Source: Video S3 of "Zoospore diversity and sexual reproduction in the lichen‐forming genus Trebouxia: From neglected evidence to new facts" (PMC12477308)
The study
The authors grow axenic cultures of four Trebouxia species and follow the motile, flagellate stages of their life cycle in living cells by light microscopy, alongside scanning electron microscopy and a search for meiotic genes.

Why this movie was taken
It is part of the basic live description of Trebouxia decolorans, a strain isolated from the lichen Xanthoria parietina. Cells from 3-week cultures were suspended in liquid Bold's Basal Medium and placed on a thin layer of the same medium with agar on a slide, without a coverslip, so that cell groups could be filmed unfixed. Single panel, colour camera, transmitted light, magnification up to 400x. No stain or fluorescent marker and no experimental treatment is described; colours are those of the unstained cells. No clock, scale bar or labels are visible in the frames supplied. The frame interval and playback speed are not stated; stills in the related figure span about 15 s.

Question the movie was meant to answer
What, if anything, changes in the cells and cell groups during the recording, where, and what are the shape, arrangement and movement of any cells that change?

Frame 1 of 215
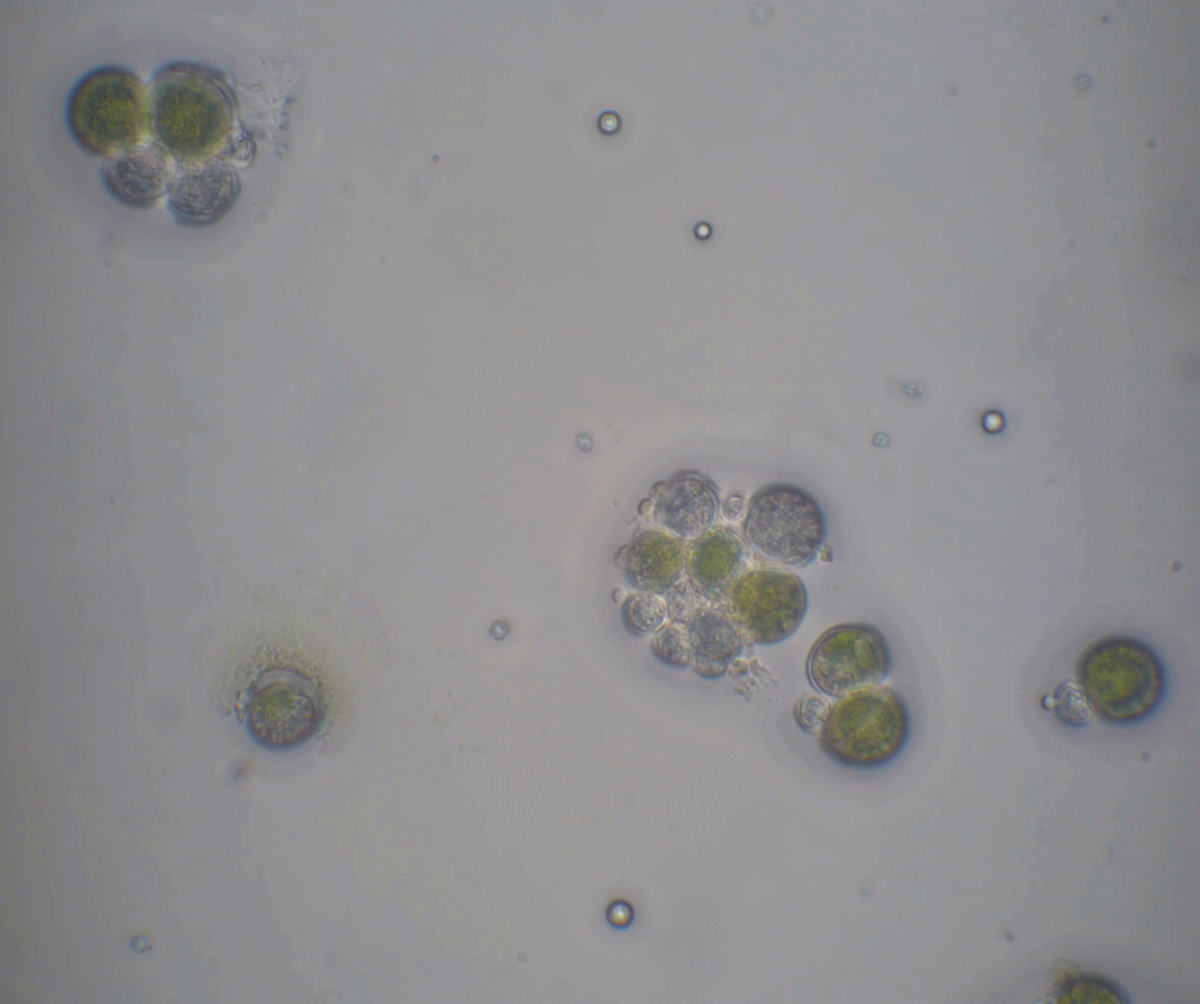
Trebouxia decolorans is a unicellular green alga, the photosynthetic partner in Xanthoria lichens, grown here without its fungus. Each vegetative cell is a walled sphere largely filled by one lobed chloroplast, whose chlorophyll supplies the natural contrast. In Trebouxia generally, a mature cell can divide its protoplast repeatedly inside the mother wall and become a sporangium. The daughters either stay as walled, non-motile spores or become naked, biflagellate zoospores that leave when the wall opens. Motile cells may also act as gametes, and appearance alone cannot separate the two roles. Liquid medium after weeks on a plate probably favours release, so the recording asks which cells change and what comes out.

At the start, the population is mixed. Rounded pigmented cells sit in small groups beside colourless, granular or wrinkled ones, which are probably dead cells or spent sporangia with leftover walls. In the central group, a large cell at the edge has mottled, coarsely lumpy green contents filling it to the wall, as expected of a divided protoplast, though a lobed chloroplast could look similar. Its neighbour in the adjacent pair has contents drawn back from a distinct wall. A separate cell lies in a halo of fine greenish granules, perhaps leaked contents. One still frame cannot show whether any cell is motile.

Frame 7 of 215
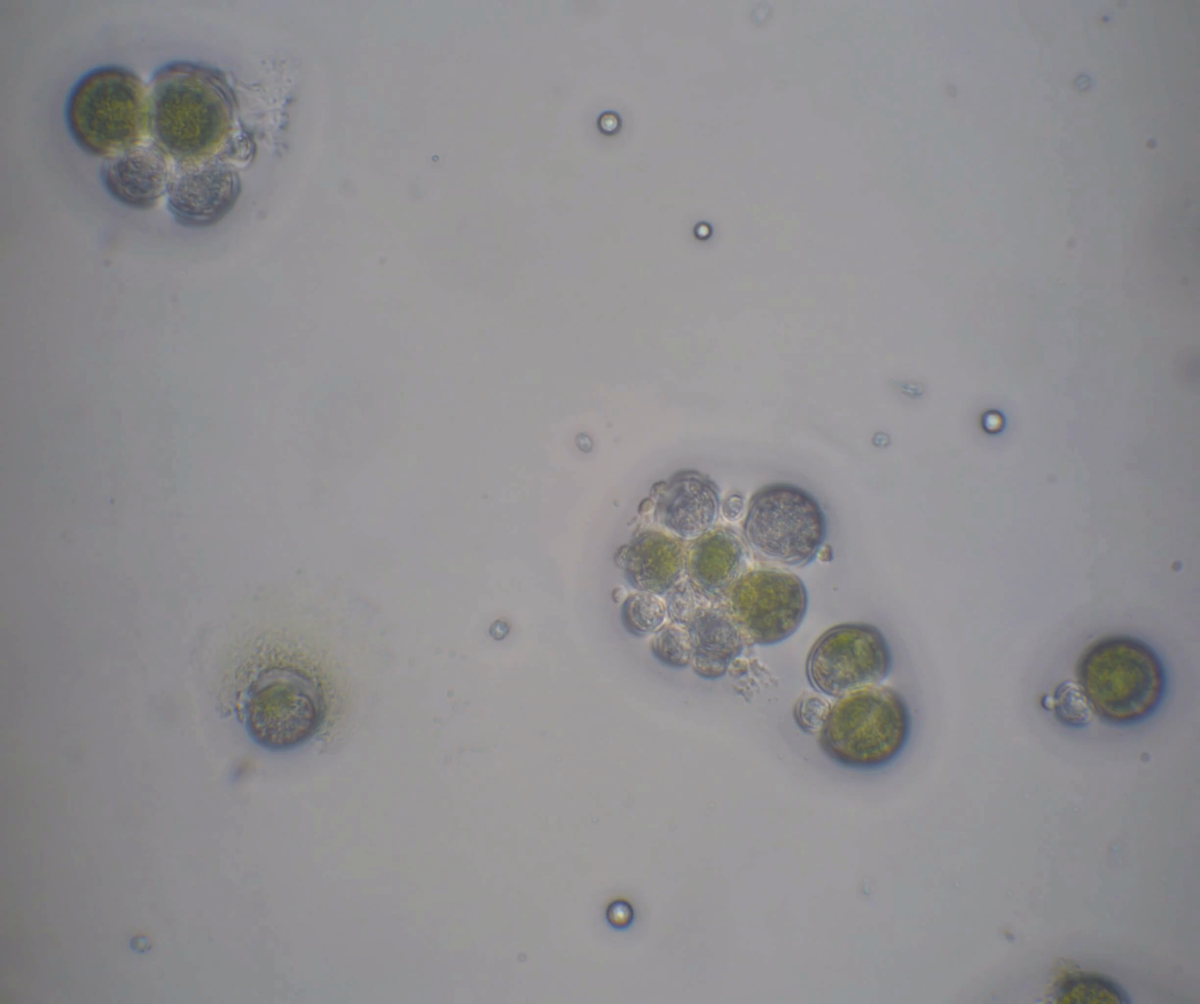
No cell opens, divides or releases anything over this short interval. The large mottled cell at the edge of the central group keeps its rounded outline, its intact-looking wall and its pattern of lumps. The faint differences in its contents are no larger than those in neighbours whose contents are at rest, so they reflect video compression and give no sign of daughter cells shifting inside the mother wall.

The adjacent cell's contents remain drawn back from its wall without rounding up further, and the colourless cells hold their shape, consistent with dead cells or spent walls. The greenish granules around the isolated cell neither spread nor stream away, so any leakage probably happened before filming. The small free bodies also stay in place, so none is behaving as a swimming zoospore or gamete. If the mottled cell is a sporangium, it is still closed and its contents are quiet.

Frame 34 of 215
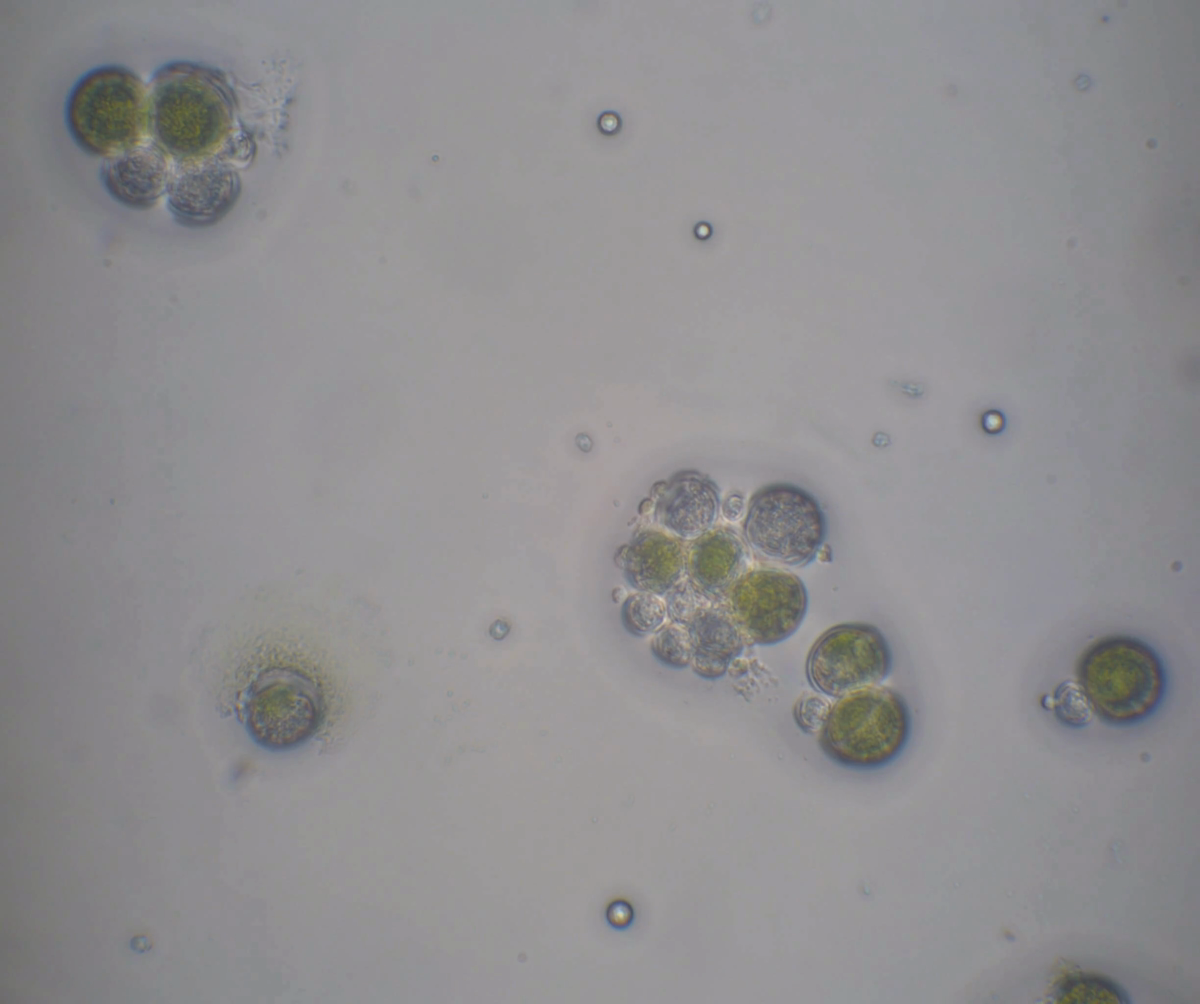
Over this longer interval the system is still in a closed state: no wall opens, no cell divides and nothing swims free. The large mottled cell keeps the same size and outline, so any daughters inside are still confined and the wall is not visibly swelling or giving way.

The green lumps inside that cell stay where they were, and the small differences in their detail match those in the intact green cell below it in the nearby pair. The contents are therefore at rest at this resolution. That does not argue against a sporangium, since tightly packed daughters, or daughters that do not yet beat their flagella, could lie still. It does mean that only the lumpy appearance suggests one so far, and a lobed chloroplast remains possible.

The colourless cells stay unchanged, and the granules around the isolated cell do not disperse. The small free bodies hold position, so they are not swimming, and the liquid around the cells shows no obvious flow.

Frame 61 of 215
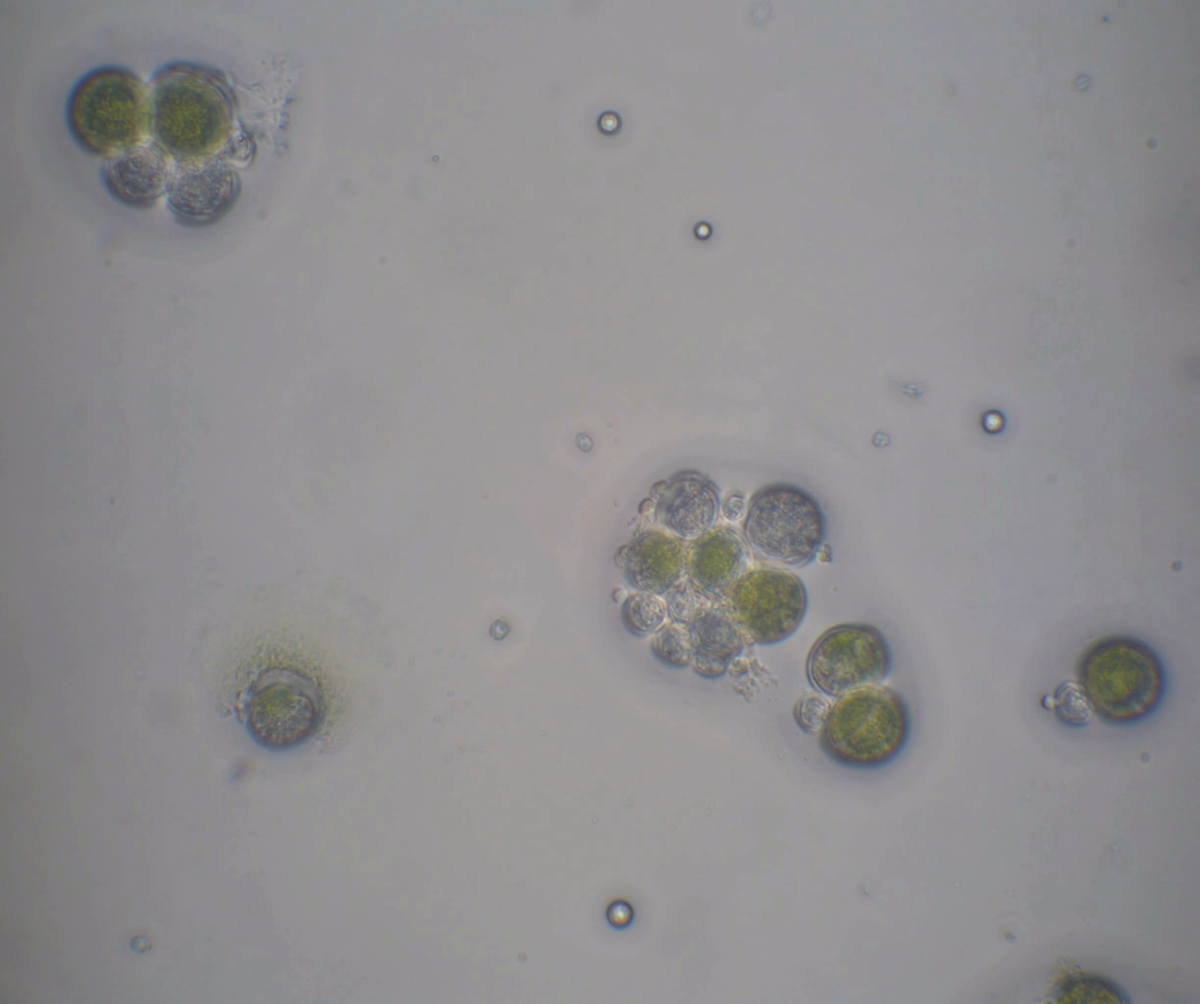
The large mottled cell is still closed and its contents have not rearranged. The same lumps and darker gaps lie in the same places as at the start, and the wall outline is unchanged. The slight loss of likeness over these frames is equally strong in the intact green cell of the nearby pair, so it comes from the recording and not from daughters moving.

A resting interior fits either reading: a vegetative cell with a deeply lobed chloroplast, or a mature sporangium whose daughters are packed too tightly to move. If they are zoospores or gametes, they show no jostling that could be read as flagellar beating inside the mother wall.

No wall has opened, and nothing swims in the surrounding liquid. The colourless cells and the granules around the isolated cell are unchanged.

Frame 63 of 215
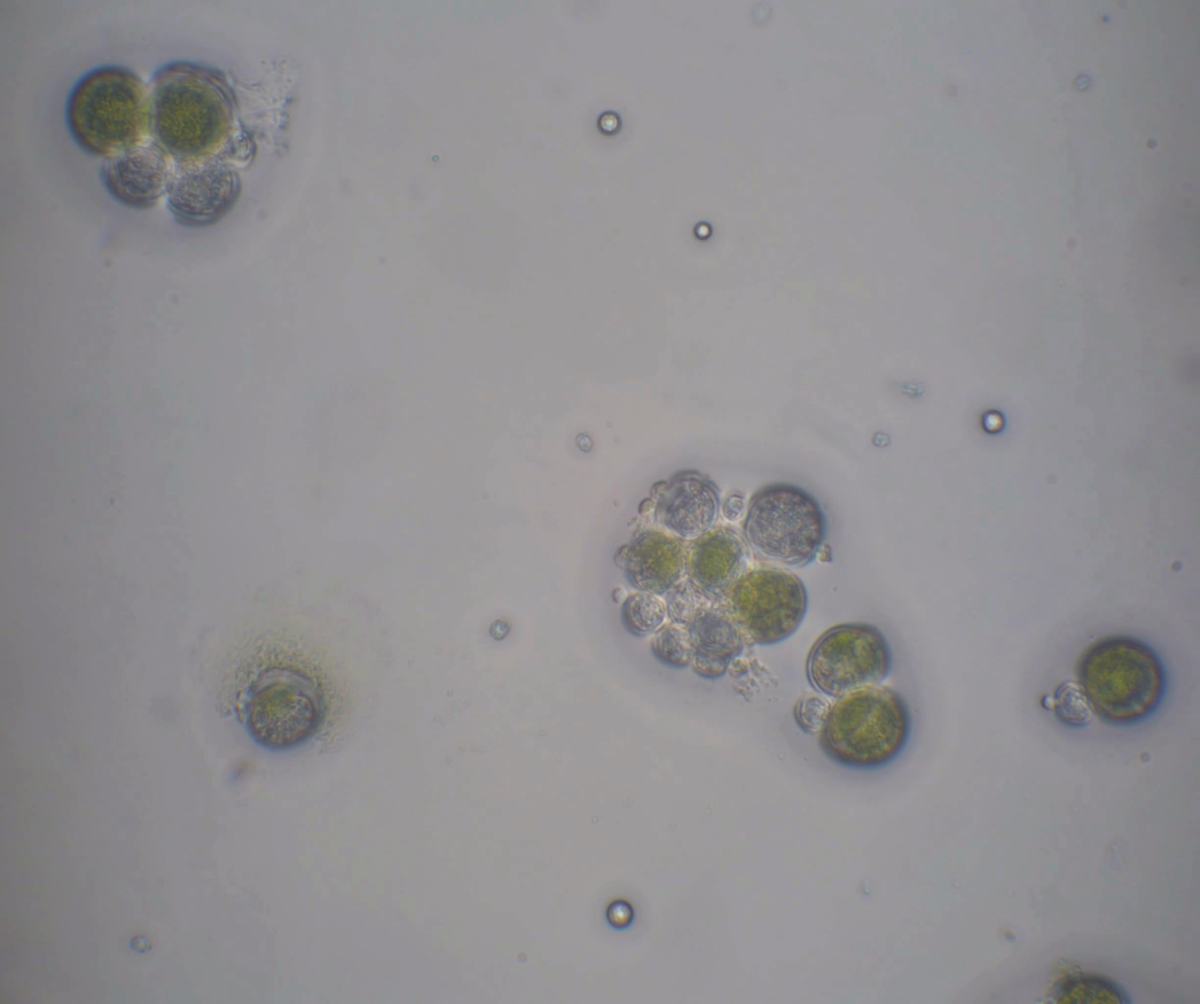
The population does not visibly change over these two frames, the first of which merely repeats frame 61: no wall opens, no daughter cell emerges and nothing swims. The large mottled cell keeps its outline and the same arrangement of green lumps. If it is a sporangium, its daughters are still enclosed and at rest.

The large colourless cell beside it shows a slightly different grain, but the empty background changes tone at the same moment, so image compression is the cause rather than moving contents. The same applies to the faint differences in grain in the mottled cell. Whether it is a sporangium will therefore have to be decided by a cell seen leaving, not by its texture.

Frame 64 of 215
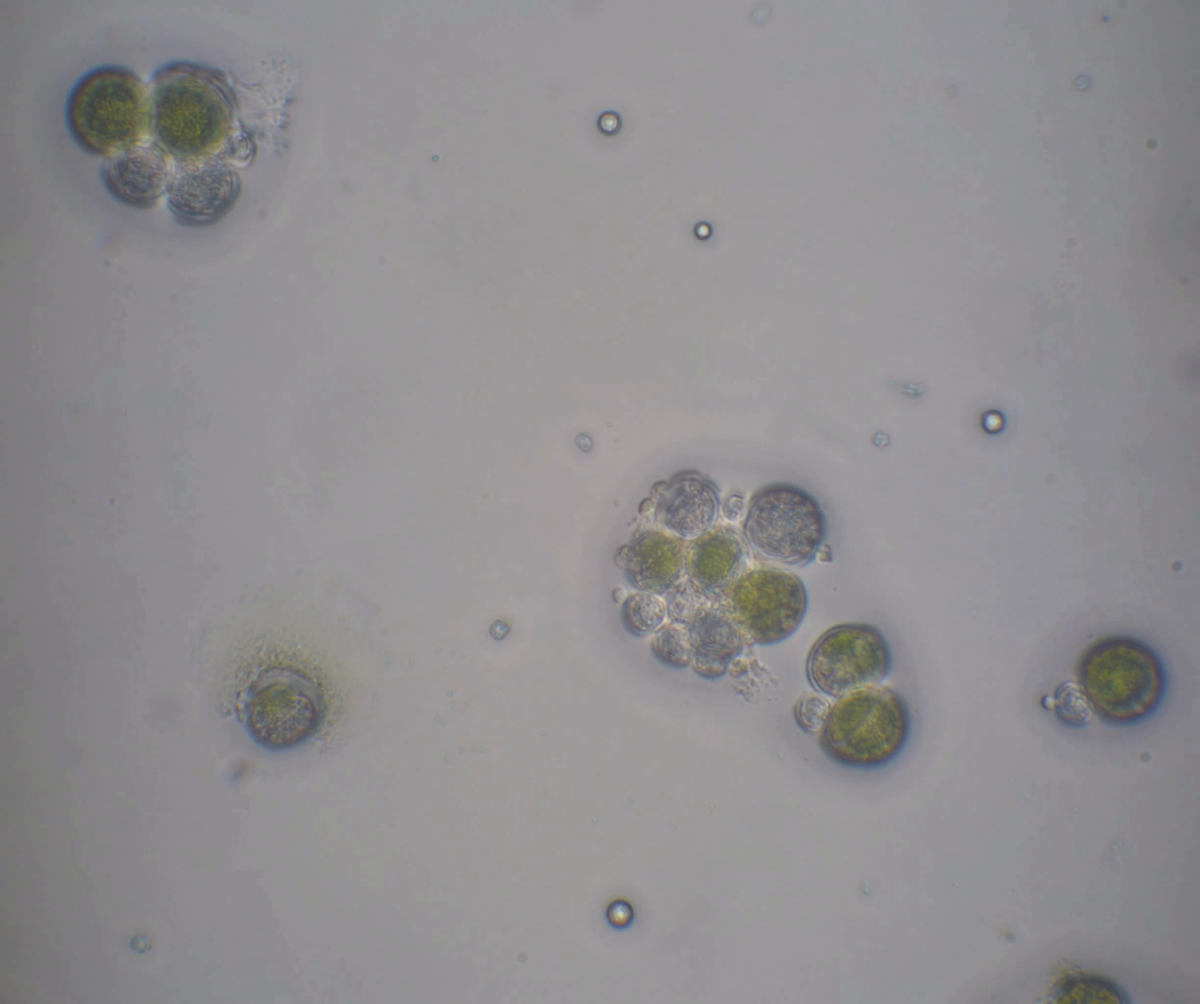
The cells do not visibly change over this single frame step. The large mottled cell remains a closed sphere with the same lumps and gaps inside an unbroken wall, so if it is a sporangium, its daughters are still confined. Its neighbour's contents stay drawn back from the wall, and no free body swims.

The slight softening of texture appears in the green and colourless cells alike and in the empty medium, so it reflects video compression rather than living movement. The case for a sporangium rests on the cell's size and coarsely lumpy contents alone, and it stays provisional.

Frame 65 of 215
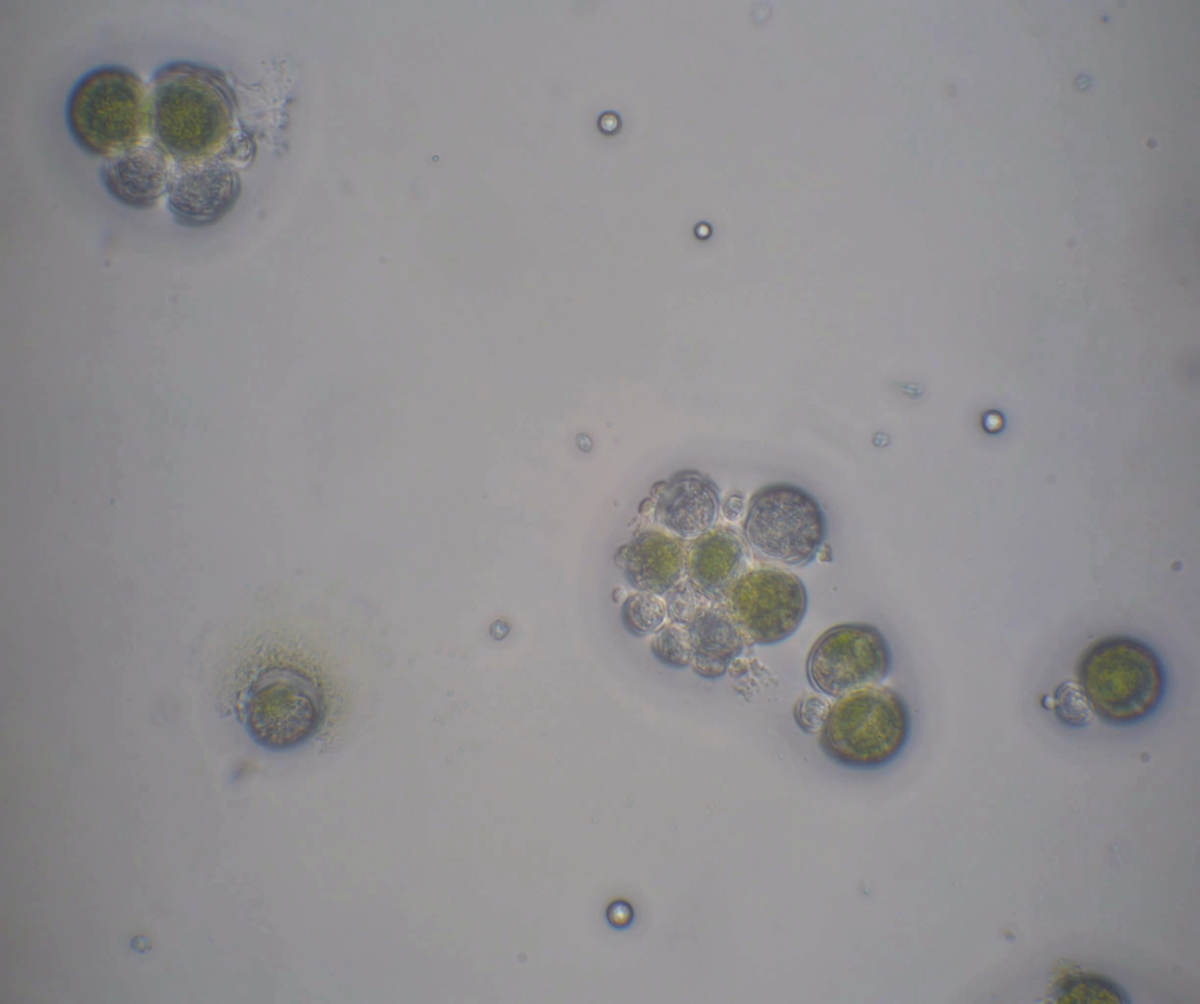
The cells again do not visibly change over this single frame step. The large mottled cell stays closed, with an unbroken outline and the same lumps and gaps. Any daughters inside remain confined, and the wall shows no bulge or thinning that would signal imminent release. The faint differences in its grain are no larger than those in the colourless cells, which are probably dead or spent, so they do not count as movement.

The neighbour's contents remain drawn back from its wall, and the small free bodies nearby hold their positions, which argues against active swimming at this moment. This neither strengthens nor weakens the provisional sporangium reading, since the contents have been still throughout and only an abrupt wall rupture or the exit of a cell would decide it.

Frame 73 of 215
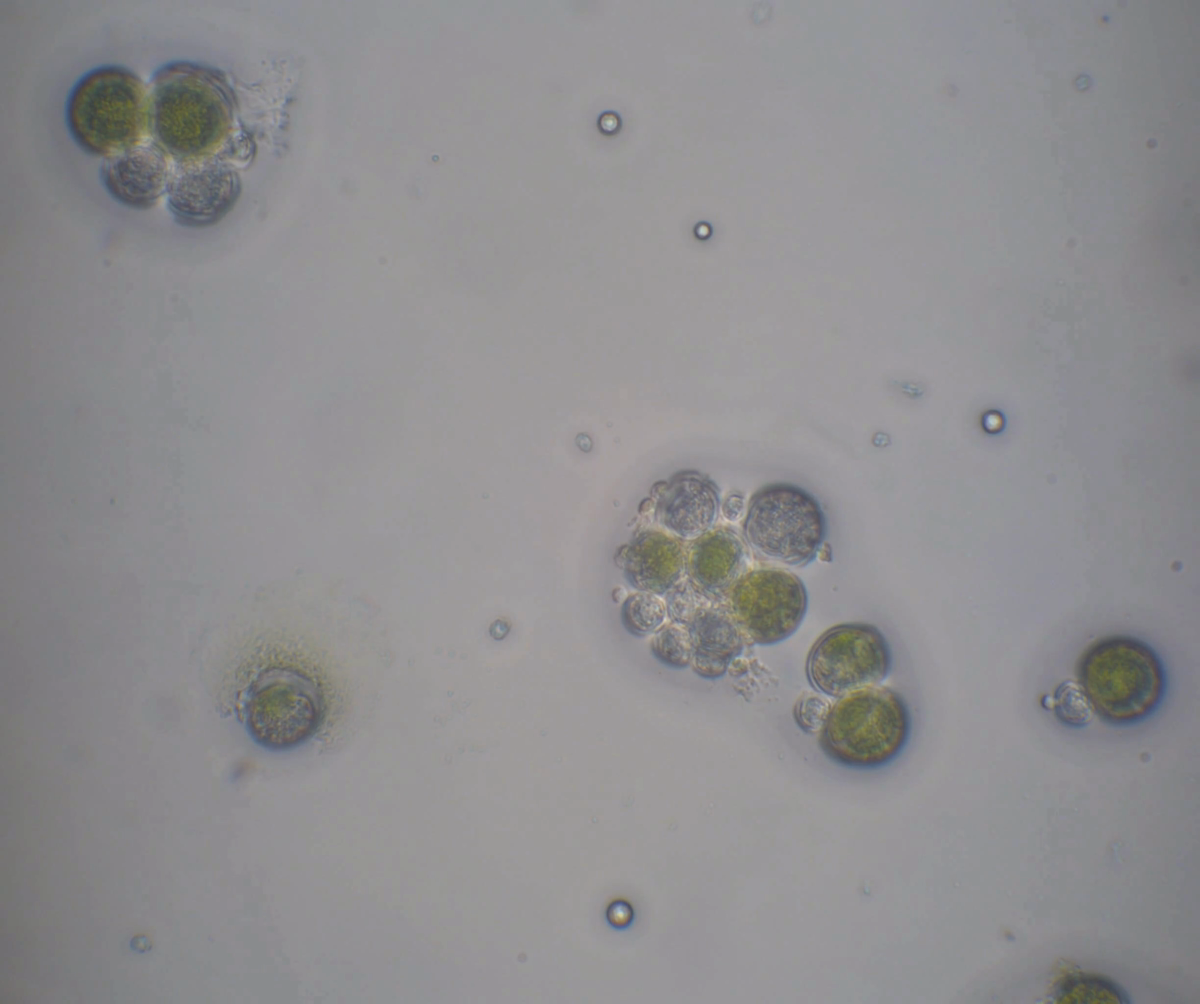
The large mottled cell is still closed, and its contents remain at rest. Its lumps, its darker gaps and its wall keep the places they have held since the start, including the lumps near its free lower edge, and what differs from eight frames ago is grain that changes just as much in the intact green cell of the nearby pair. The wall neither bulges nor draws in, so no pressure change inside can be read from its shape.

This leaves the sporangium reading where it was. In a mature sporangium the daughters may be locked together by crowding and by the mother wall, so a still interior does not rule them out, but no flagellum or complete daughter outline can be seen.

No wall opens and no cell leaves. The small free bodies in the medium hold their positions throughout, so they are not swimming.

